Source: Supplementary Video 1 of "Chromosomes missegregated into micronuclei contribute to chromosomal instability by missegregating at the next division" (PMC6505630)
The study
The authors use live imaging to follow how chromosomes are distributed when PtK1 cells (a rat kangaroo kidney epithelial line with few, large chromosomes) divide, and what becomes of the daughter cells.

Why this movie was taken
It shows a mitosis after the drug treatment used throughout the study. Cells were kept in 20 µM STLC, an inhibitor of the spindle motor Eg5, for 3 hours, and the drug was then washed out. Cells with monopolar spindles were located after washout and filmed individually. This is a single panel of transmitted-light phase contrast (60x/1.4 NA objective), with no fluorescent marker; condensed chromosomes look dark. One image was taken per minute for 90 min, at about 36 °C. The printed clock gives elapsed minutes, with 0 at the first frame rather than at a particular mitotic stage. Scale bar 5 µm according to the video caption (the related still figure states 10 µm for its own bar).

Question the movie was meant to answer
How do the chromosomes of this cell behave through mitosis after the drug is removed, and how are they packaged in the daughter cells?

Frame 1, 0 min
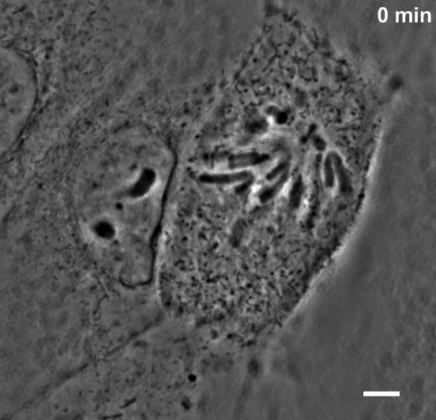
This PtK1 kidney epithelial cell is in a prometaphase-like state, with its chromosomes still gathered around what appears to be a single spindle pole. The nuclear envelope is gone, and condensed chromosomes fan out from a common clear zone with their arms pointing outward. Some show two parallel rods, probably sister chromatids still held together. The fan is lopsided, and a fainter body lying apart from it may be an outlying or out-of-focus chromosome. Mitochondria and other granules fill the surrounding cytoplasm but are sparse within the array, as expected where spindle microtubules exclude organelles. The microtubules and centrosomes themselves are unlabelled, so monopolarity is inferred from this layout and the selection of the cell. PtK1 cells stay flat in mitosis, which keeps their few large chromosomes visible; the neighbour, with its intact nucleus and dark nucleoli, is in interphase.

Normally, Eg5 slides antiparallel microtubules apart, separating the centrosomes into two poles. STLC blocks this, and the spindle checkpoint delays anaphase. In other work, monopolar geometry promotes faulty kinetochore attachments, including sisters bound to the same pole; after washout, a spindle can become bipolar while some kinetochores remain merotelic, bound to both poles. The test is whether this cell corrects such errors or leaves chromosomes lagging, missegregated or packaged in micronuclei.

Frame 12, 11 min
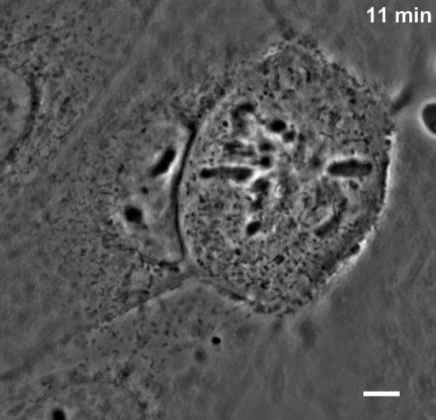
The cell is still in prometaphase, but its chromosomes now surround one clear zone on two sides instead of fanning from one side of it. The fan persists through about 6 min while individual chromosomes bend and swivel; over the next few minutes it opens up. By 11 min most chromosomes form a ragged column on the side nearer the interphase neighbour. At least two lie across the clearing, and the most distinct points its arms toward the free edge. The inner ends on both sides face the same organelle-poor centre, which fits chromosomes tethered to a monopole, or to two poles still too close together to tell apart. With STLC gone, Eg5 can again push the centrosomes apart, but no second organelle-poor zone yet marks a separate pole.

The faint outlying body has sharpened into a chromosome at the end of the column. I see no coordinated sister separation, so anaphase has not begun, and mono-oriented chromosomes would be expected to keep the checkpoint active. The cell has also started to round up, probably through cortical tension, while the neighbour's nucleus has narrowed against it.

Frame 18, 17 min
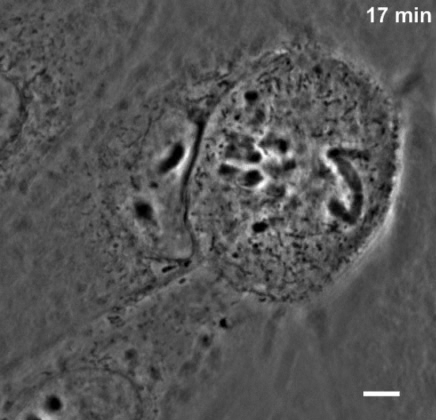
The cell is still in prometaphase: its main chromosome group keeps rearranging, but at least two chromosomes on the far side have not congressed. These stay near the free edge throughout. One keeps an end toward the clearing and its arms outward, while the other comes fully into view as a long, bent chromosome curving around the clearing. That suggests a pole lies there, with kinetochores held toward it and the arms perhaps pushed outward by microtubules and chromokinesins. Neither shows a sustained move toward the main group, so stable attachment to both poles seems unlikely yet.

In the main group, chromosomes swivel and draw into a tighter cluster, with one still outlying beyond its end. Chromosomes on both sides still face a single organelle-poor centre, so a persistent monopole, or poles that have only begun to part, both remain possible. I see no sister separation, consistent with a checkpoint delay. The cell's outline continues to round up.

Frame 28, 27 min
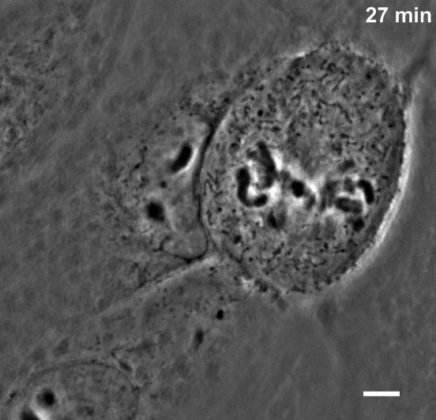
The cell is building a bipolar spindle and drawing chromosomes onto its equator. At 18–21 min chromosomes still fan toward the neighbour on one side and toward the free edge on the other, with inner ends facing one clear centre. Small chromosomes then move into that centre, and by 24–27 min a compact one sits midway between the groups, so the chromosomes make a rough row across the cell. Over the same minutes the single clear centre gives way to two organelle-poor zones, one on each side of the row and about 9 µm apart at 27 min if the bar is 5 µm. These probably mark the two half-spindles, with Eg5 again sliding the poles apart along an axis that crosses the row.

The row is therefore probably a loose, early metaphase plate seen edge-on. Its large chromosomes hold their inner ends at the spindle and let their arms project outward beyond it; another PtK1 cell filmed in this study shows the same layout before anaphase. Some could still be mono-oriented or merotelic, since no kinetochores are labelled. At least three bodies lie at the free-edge end of the row. The outlying chromosome fades from view by about 23 min, so I cannot tell whether it congressed. Incomplete attachment would be expected to keep the checkpoint active.

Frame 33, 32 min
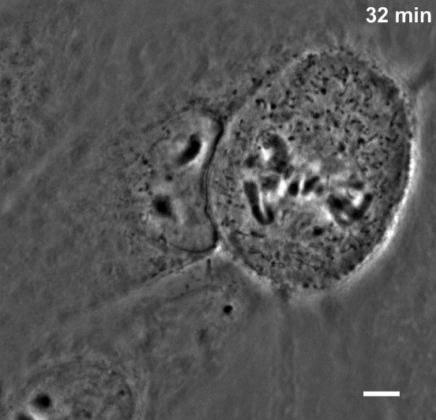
The cell keeps its chromosomes in a loose row across a now clearly bipolar spindle, in late prometaphase or early metaphase. The two organelle-poor zones flanking the row move a little further apart, to roughly 11–12 µm by 31–32 min if the bar is 5 µm, which fits poles still being pushed outward. The two ends of the row do not move apart, so this is not anaphase. Within it, chromosomes swivel and rebend from minute to minute. The large ones nearest the neighbour alter their arm directions, and those near the free edge regroup into a V-shaped cluster. This suggests that kinetochore attachments are still being tested.

The main change is in the middle of the row, where the compact body is joined by a second, already faintly visible beside it at 27 min. By 30 min they form a distinct close pair, which then reorients and stays between the groups. They may be two small chromosomes at the equator or sister chromatids of one seen apart; without kinetochore labels I cannot tell. Small chromosomes within the spindle and large ones around its rim is the arrangement expected of a PtK1 plate. Any chromosome not yet bioriented would be expected to sustain the checkpoint.

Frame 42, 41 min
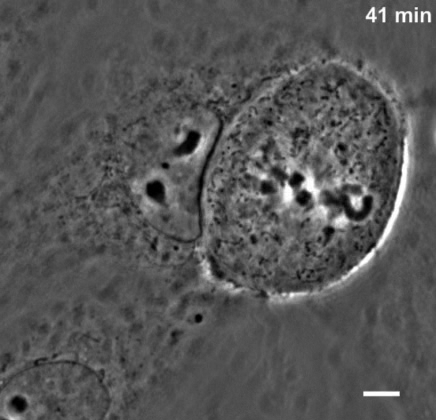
The cell holds a metaphase-like row while individual chromosomes keep adjusting within it. Around 34–36 min the large chromosomes on the neighbour side swing and straighten. By 38 min they form a compact fan of rods, with inner ends converging on the middle of the row and arms pointing back toward the neighbour. Kinetochore microtubules probably hold those inner ends at the spindle's equator while the long arms lie outside it. Their fading by 41 min fits a focus shift or arms tilting out of the plane, not chromosome loss.

At the free-edge end, one chromosome resolves as a long U that stays put with a small rod beside it, its arms likewise projecting outward from the row. The central pair keeps pivoting, and by 41 min its bodies sit obliquely; this could reflect small oscillations at the equator or a tilting spindle. The two organelle-poor zones stay about 11 µm apart on either side of the row if the bar is 5 µm, and faint striations run from the middle of the row into one of them at 37–40 min, probably spindle fibres. Spindle length is therefore steady and sisters have not parted. That fits a checkpoint still waiting on some kinetochores, although this layout cannot show which. The cell continues to round.

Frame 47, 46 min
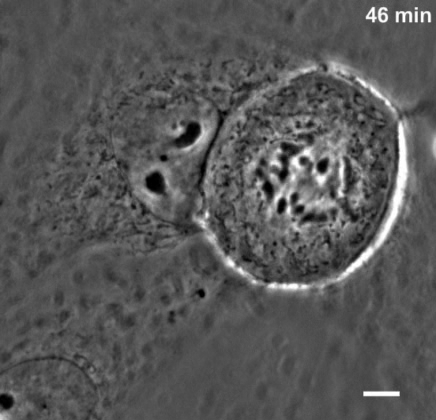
The cell is probably entering anaphase: the single chromosome row, held for about 20 minutes, splits open between 44 and 46 min. At 43 min the central bodies show double outlines, and by 45 min several short bodies occupy the middle of the row while the neighbour-side chromosomes stay tightly clustered. The U-shaped chromosome holds at the free-edge end until then. By 46 min it is no longer recognisable: a long, straight rod lies there, and many short rods encircle a clear centre. Chromatin has spread toward both half-spindles, filling the organelle-poor zones that flanked the row, and the new clear centre is probably the interzone with its microtubules. More bodies are now distinct, as expected if cohesin has been cleaved and sisters counted as one are now two.

The bodies form a ring rather than two straight lines, so the spindle is probably also tilting or turning as the rounded cell gives it room. A tilted prometaphase rosette could look similar at 46 min, and the last step takes only a minute, so a focus change may exaggerate it. The split along the former spindle axis makes anaphase onset the likelier reading.

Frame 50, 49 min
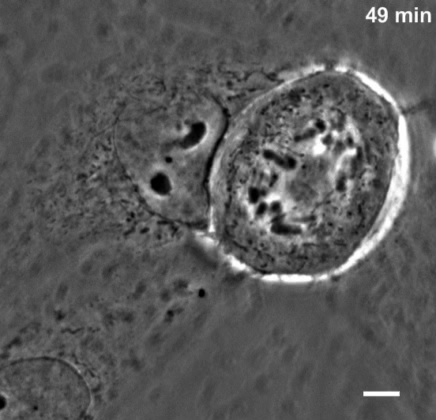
The cell is in anaphase: its chromosomes move outward from a shared centre over three minutes instead of swivelling in place. The ring opens by 47 min, then chromosomes collect into two main groups, one near the lower contact with the neighbour and the other on the opposite, upper free-edge side. The gap between them widens steadily, by roughly 1–2 µm per minute if the bar is 5 µm, a plausible anaphase speed for PtK1 cells. The organelle-free zone they leave probably holds interpolar microtubules. The line joining the groups has turned by some 25–30° from the earlier spindle axis, so the spindle rotates in the rounded cell as it divides.

The separation is not clean. A dumbbell-shaped chromosome on the neighbour side keeps its thicker end toward the centre, between the groups, and another lingers along the free edge. They may be lagging through merotelic attachment, but a tilted spindle could also place them there. No cleavage furrow is visible yet.

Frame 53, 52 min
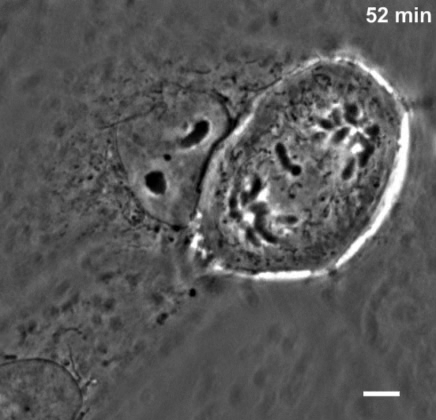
The cell is now clearly in anaphase, with a single chromosome lagging at its equator. The two main groups compact and move apart at roughly 1.5 µm per minute if the bar is 5 µm, and the cell lengthens along the same axis. This suggests that spindle elongation (anaphase B) is adding to the pull of shortening kinetochore fibres. Two coherent groups confirm that the spindle works as a bipolar one.

The dumbbell chromosome stays midway, turning until it lies across the spindle axis with its knob toward the spindle centre. Merotelic attachment, with opposing pulls on one kinetochore, would explain the stall, though weak attachment or unseparated sisters remain possible. The chromosome I flagged along the free edge is drawn in at the trailing side of its group, so it is not a persistent laggard. A short rod also trails the group nearer the neighbour. Mitochondria and granules begin to enter the interzone, but no clear furrow has formed.

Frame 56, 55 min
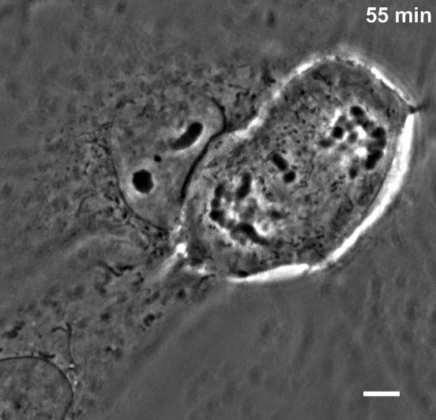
The cell is moving into late anaphase and seems to be starting cytokinesis, with the lagging chromosome still at its equator. From 53 min the flank facing the neighbour bends inward near the midzone, and by 55 min it is clearly indented. This is probably an early furrow, driven by RhoA-dependent actomyosin contraction. The opposite flank stays smooth, so ingression is one-sided, and pressure from the neighbour's nucleus could add to the dent.

The two main sets still separate, but more slowly, at roughly 0.7 µm per minute if the bar is 5 µm. Their chromosomes spread into open arcs around clear centres, probably near the poles, rather than packing tightly. Mitochondria fill more of the interzone.

The dumbbell chromosome stays between the sets; its rod looks shorter and a constriction sharpens between rod and knob. Stretched centromeric chromatin, partly separated sisters or tilting could explain this. The short rod also still trails the neighbour-side set. Neither has rejoined, so the laggard now risks being packaged separately.

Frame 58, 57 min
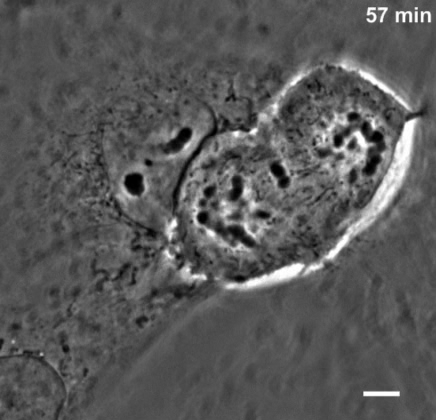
The cell is now clearly in cytokinesis: the one-sided indentation sharpens within two minutes into a notch that cuts in near the laggard. The neighbour's nucleus moves away as this happens, which weakens my suggestion that it was making the dent and favours active actomyosin contraction. The opposite flank has hardly bent, so ingression remains asymmetric.

The two sets keep separating at roughly 0.7 µm per minute if the bar is 5 µm, and the daughter lobe beside the neighbour bulges against it. Their chromosomes still look individually condensed. The short rod keeps pace with its set, so it trails without being stranded.

The dumbbell chromosome shortens and its two parts draw together, which probably reflects weakening tension or a slight tilt. It joins neither set, but now lies slightly to the neighbour-side daughter's side of the furrow plane, suggesting that daughter may inherit it. Fine threads running lengthwise through the interzone are probably mitochondria aligned along midzone microtubules.

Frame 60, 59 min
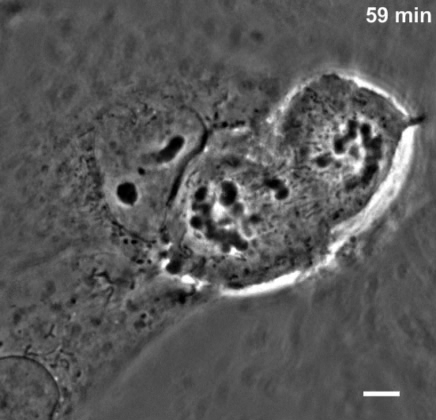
The cell is passing from late anaphase toward telophase: each main set draws into a more continuous mass while cytokinesis continues. Neighbouring chromosomes now touch or merge, leaving an open ring in the neighbour-side daughter and a horseshoe in the other. In other cells, late-mitotic chromosome clustering helps the envelope enclose each set as one nucleus, but I cannot see an envelope here. Separation of the sets slows to roughly 0.3–0.4 µm per minute if the bar is 5 µm, as expected near the end of spindle elongation.

The notch deepens, and from 58 min the opposite flank also bends inward, so the furrow is becoming two-sided.

The dumbbell turns and bends but comes no closer to its nearer set. It now lies more clearly on the neighbour-side daughter's side of the furrow, so that daughter will probably inherit it, with micronucleus formation a growing risk. The short rod moves with that set and looks smaller and fainter, probably tilting or leaving focus. A small body also trails the free-edge set on its inner side, now more distinct.

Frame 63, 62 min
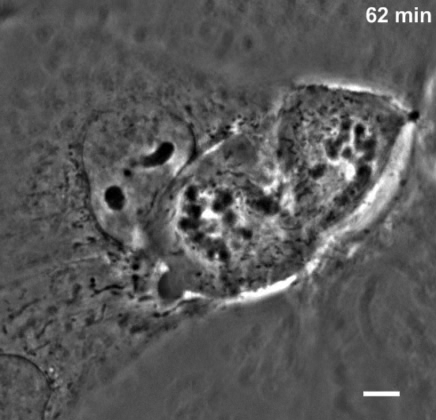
The cell is completing a strongly asymmetric cytokinesis, while the lagging chromosome remains unincorporated. The neighbour-side furrow lengthens into a narrow cleft that reaches the laggard by 60–61 min. The opposite flank changes little, so contraction still comes mainly from one side.

As the cleft advances, the laggard turns and shifts deeper into the neighbour-side daughter, beside the furrow tip but no nearer its main set. Furrow ingression or cytoplasmic flow may be pushing it, and no chromatin bridge is resolved. The sets now separate by only about 0.2 µm per minute if the bar is 5 µm, so spindle elongation is nearly over. Both sets still show separate lumps, so my earlier suggestion of continuous masses was premature. The short rod and the small body behind the free-edge set also remain detached, as possible further micronucleus candidates.

At 62 min, a smooth, organelle-free bulge appears on the neighbour-side daughter's lower border. It is probably a bleb, driven out by cytoplasmic pressure where the cortex is weak. The free-edge daughter's outline straightens, perhaps as it begins respreading.

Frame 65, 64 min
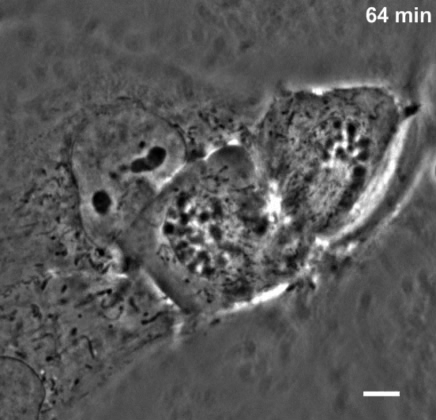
The daughters are beginning to respread as cytokinesis continues, and the laggard still has not joined a main set. The bulge on the neighbour-side daughter's lower border broadens by 63 min into a smooth, organelle-poor margin, while a second smooth dome swells beside the cleft. The first is therefore probably a spreading margin rather than the simple bleb I proposed; the dome may still be a bleb. The free-edge daughter also broadens, and the opposite flank now kinks inward more sharply, making the furrow more two-sided.

The sets move apart again, but the neighbour-side set and laggard shift together, which points to movement of the whole daughter rather than renewed spindle elongation.

Chromosomes in both sets look smaller and paler, and the laggard fades except for a dark knob near the furrow tip. Early decondensation is possible, but flattening or a focus change could also explain this. The short rod and the free-edge trailing body are no longer distinct, so their incorporation is unproven, and no nuclear envelope is resolved.

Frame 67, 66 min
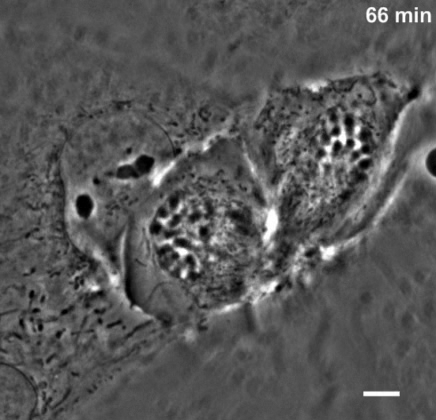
The daughters are flattening and spreading apart while a broad cytoplasmic bridge still joins them. The smooth dome beside the cleft thins into a pointed sheet that meets the sister along a straight border, so it was probably a spreading lamella rather than the bleb I allowed. The neighbour-side daughter's lower margin also extends as an organelle-poor sheet, probably through actin polymerisation, and the adjacent interphase nucleus is displaced. The free-edge daughter's bright flank dims as it thins, and its upper corner reaches outward. Daughter movement, rather than spindle elongation, is the likelier reason the chromosome sets separate further.

The laggard has left the furrow tip by 66 min. It lies as a blurred, oblique body across a narrower gap from its set, which could reflect flow, tilt or late movement toward the set, but it has not merged.

Chromosomes in both sets are again dark and distinct, which weakens my suggestion of decondensation at 64 min. The neighbour-side set has a smoother outer contour, but no envelope is resolved.

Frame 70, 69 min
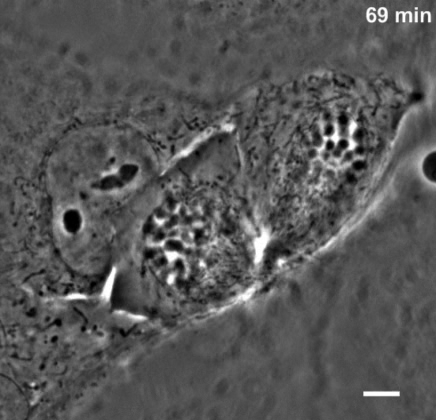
Both daughters keep flattening and spreading while the furrow nearly closes. The cleft tip, still the bright wedge beside the laggard's side of the cell, now lies close to the opposite flank. The broad bridge I described at 66 min is therefore reduced to a short neck, though I cannot see whether abscission has occurred. The free-edge daughter thins most: its upper margin rounds outward and thread-like mitochondria become separately visible. The neighbour-side daughter's smooth sheet pushes further toward the interphase cell, whose nucleus shifts and reshapes again.

The main sets drift apart by only about another 1 µm if the bar is 5 µm and stop by 68 min, so spindle elongation has probably ended. Both remain clusters of dark, distinct lumps, suggesting that chromatin has not yet decondensed much.

The laggard stays in the neighbour-side daughter, between its set and the cleft, and fades stepwise into a diffuse patch. It may be decondensing apart from the set, as a forming micronucleus would, but leaving focus as the cell flattens is equally plausible. I see neither merging nor an envelope around it.

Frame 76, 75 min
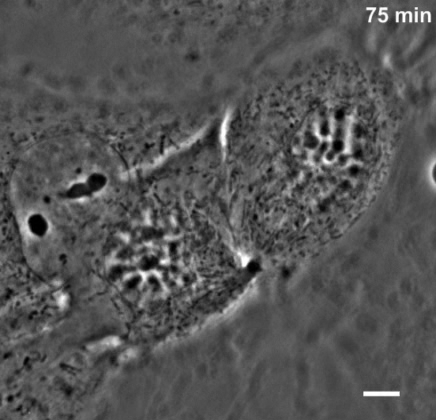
The daughters are finishing cytokinesis and settling into flat interphase-like shapes. The neck has narrowed at the flank opposite the cleft, where a dark body appears at the cleft tip at 72 min and sharpens by 75 min. It is probably the midbody, the packed remnant of midzone microtubules, although unlabelled debris or chromatin cannot be excluded; I cannot tell whether abscission has occurred.

The free-edge daughter loses its bright flank and pointed upper attachment, becoming a thin, rounded sheet. The other spreads toward the neighbour, nearly closing the gap there as the interphase nucleus shifts away. Its chromosome set travels with it, so the sets separate again through daughter movement rather than spindle elongation.

In both daughters, chromosomes lose contrast and their edges begin to blend, most clearly on the neighbour side. Early decondensation is plausible, but thinning could contribute. A fine arc beside that set through 71–74 min may be a reforming envelope or a mitochondrion. The laggard is no longer distinguishable, so its fate stays unresolved.

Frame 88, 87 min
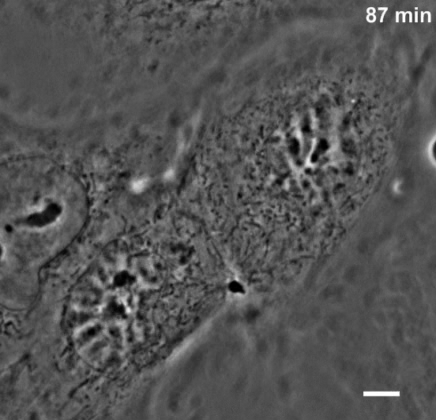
The daughters are in telophase, rebuilding interphase nuclei, and one probably also carries a micronucleus. In the neighbour-side daughter, chromosomes swell and pale from 77 min into broad domains separated by bright clefts. A fine, scalloped outline hugs them by 79–81 min, probably a reforming nuclear envelope following individual chromosomes; the enlarging nucleus fits nuclear import and decondensation. Two dark bodies sharpen inside, probably nucleoli as rRNA transcription resumes, although condensed chromatin remains possible. The free-edge set also blurs and dark bodies persist there, but its envelope is less clear.

From 81 min, a separate dark patch with a faint rounded outline persists beside the neighbour-side nucleus, toward the furrow. Its position fits the lost laggard, now probably enclosed as a micronucleus, though a nuclear lobe cannot be excluded.

The dark body at the neck stays there and becomes compact by 83 min, supporting a midbody. Abscission is not resolved; in other cultured cells it often comes much later. The daughters flatten against each other and their bright cleft fades, consistent with renewed adhesion.

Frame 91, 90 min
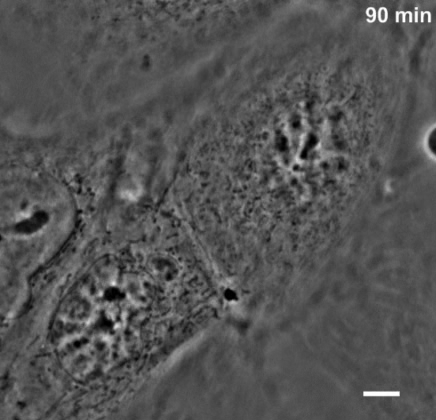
The neighbour-side daughter now packages its chromatin into two compartments: a main nucleus and, almost certainly, a micronucleus. By 90 min a fine, continuous rim encloses the separate dark patch, about 4 µm across if the bar is 5 µm. The main nucleus has its own smoother contour beside it, which makes the nuclear lobe I allowed at 87 min unlikely. The micronucleus lies on the furrow side, where the laggard was lost from view, so it most likely contains that chromosome, though tracking was interrupted. An envelope probably formed around the laggard because it was too far from the main set to be enclosed with it.

Pale chromosome domains and dark, probably nucleolar bodies persist in the main nucleus. The free-edge daughter still shows dark bodies without a resolved envelope, partly because it blurs at 90 min. The probable midbody remains at the daughters' straight border, so abscission is unproven.

Drug removal therefore allowed bipolar division, but a lagging chromosome apparently escaped correction; merotely remains the likeliest cause, and the daughters' chromosome counts are unknown.

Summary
This PtK1 cell recovers from Eg5 inhibition, divides in two, and leaves one lagging chromosome outside the main nuclei. At 0 min, its chromosomes fan around an apparent single pole, and until about 20 min they still face one clear centre. With STLC removed, Eg5 can push the centrosomes apart. Between about 22 and 27 min the clear centre is replaced by two organelle-poor zones flanking a row of chromosomes, the layout of a bipolar spindle with an early plate seen edge-on, although the poles are unlabelled. This loose, metaphase-like row persists until about 44 min while chromosomes keep adjusting and the cell rounds up. The row splits at 44–46 min, the likely start of anaphase, which is unmistakable by 49–52 min. One dumbbell-shaped chromosome stalls at the equator as spindle elongation separates the main sets. A largely one-sided furrow appears from 53–57 min and, as it cuts in, the laggard ends up in the neighbour-side daughter. The daughters respread from about 63 min and the neck narrows by 69–75 min. From 77 min, chromatin decondenses and a nuclear envelope becomes visible in the neighbour-side daughter. By 90 min that daughter has a main nucleus and almost certainly a micronucleus.

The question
The movie answers this partly. After washout, chromosomes gather on the equator of a bipolar spindle (about 24–44 min) and most segregate as two coherent sets, but one lags at the equator (52–57 min) and stays apart from its set as the furrow closes (59–66 min). The neighbour-side daughter packages its chromatin into a main nucleus and a separate rimmed micronucleus (81–90 min, clearest at 90 min). The micronucleus most likely contains the laggard, but tracking was lost between about 71 and 78 min, so identity is inferred from position. The free-edge daughter's packaging is unclear because no envelope is resolved and it blurs at the end. Merotely, the chromosome's identity and the daughters' chromosome counts cannot be determined without labels.

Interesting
1. The laggard has a rod and knob joined by a constriction (49–57 min), and its probable micronucleus contains a dark body at 90 min. In this species, the X chromosome has been reported to carry the nucleolus organiser at a secondary constriction, so the laggard could be the X, and the dark body a nucleolus. Confidence is low, since a stretched centromere or paired sisters could look similar. rDNA FISH with centromere and fibrillarin staining of the same cell would test this.

2. The furrow cuts in mainly from the flank beside the interphase neighbour. Adhesion, an off-centre spindle or uneven RhoA activity could bias it. The asymmetry is clear, its cause unknown. Comparing isolated and contacted cells, with RhoA and myosin reporters, would separate these.

3. The cell keeps a metaphase-like row for about 20 min, yet a chromosome still lags. Merotelic attachment would explain both, because in other work it neither prevents alignment on the way to anaphase nor is detected by the checkpoint [PMC2719800]. Confidence is moderate, since the laggard cannot be traced back to one chromosome in the row. Three-dimensional imaging of kinetochores, tubulin and Mad2 would test this.

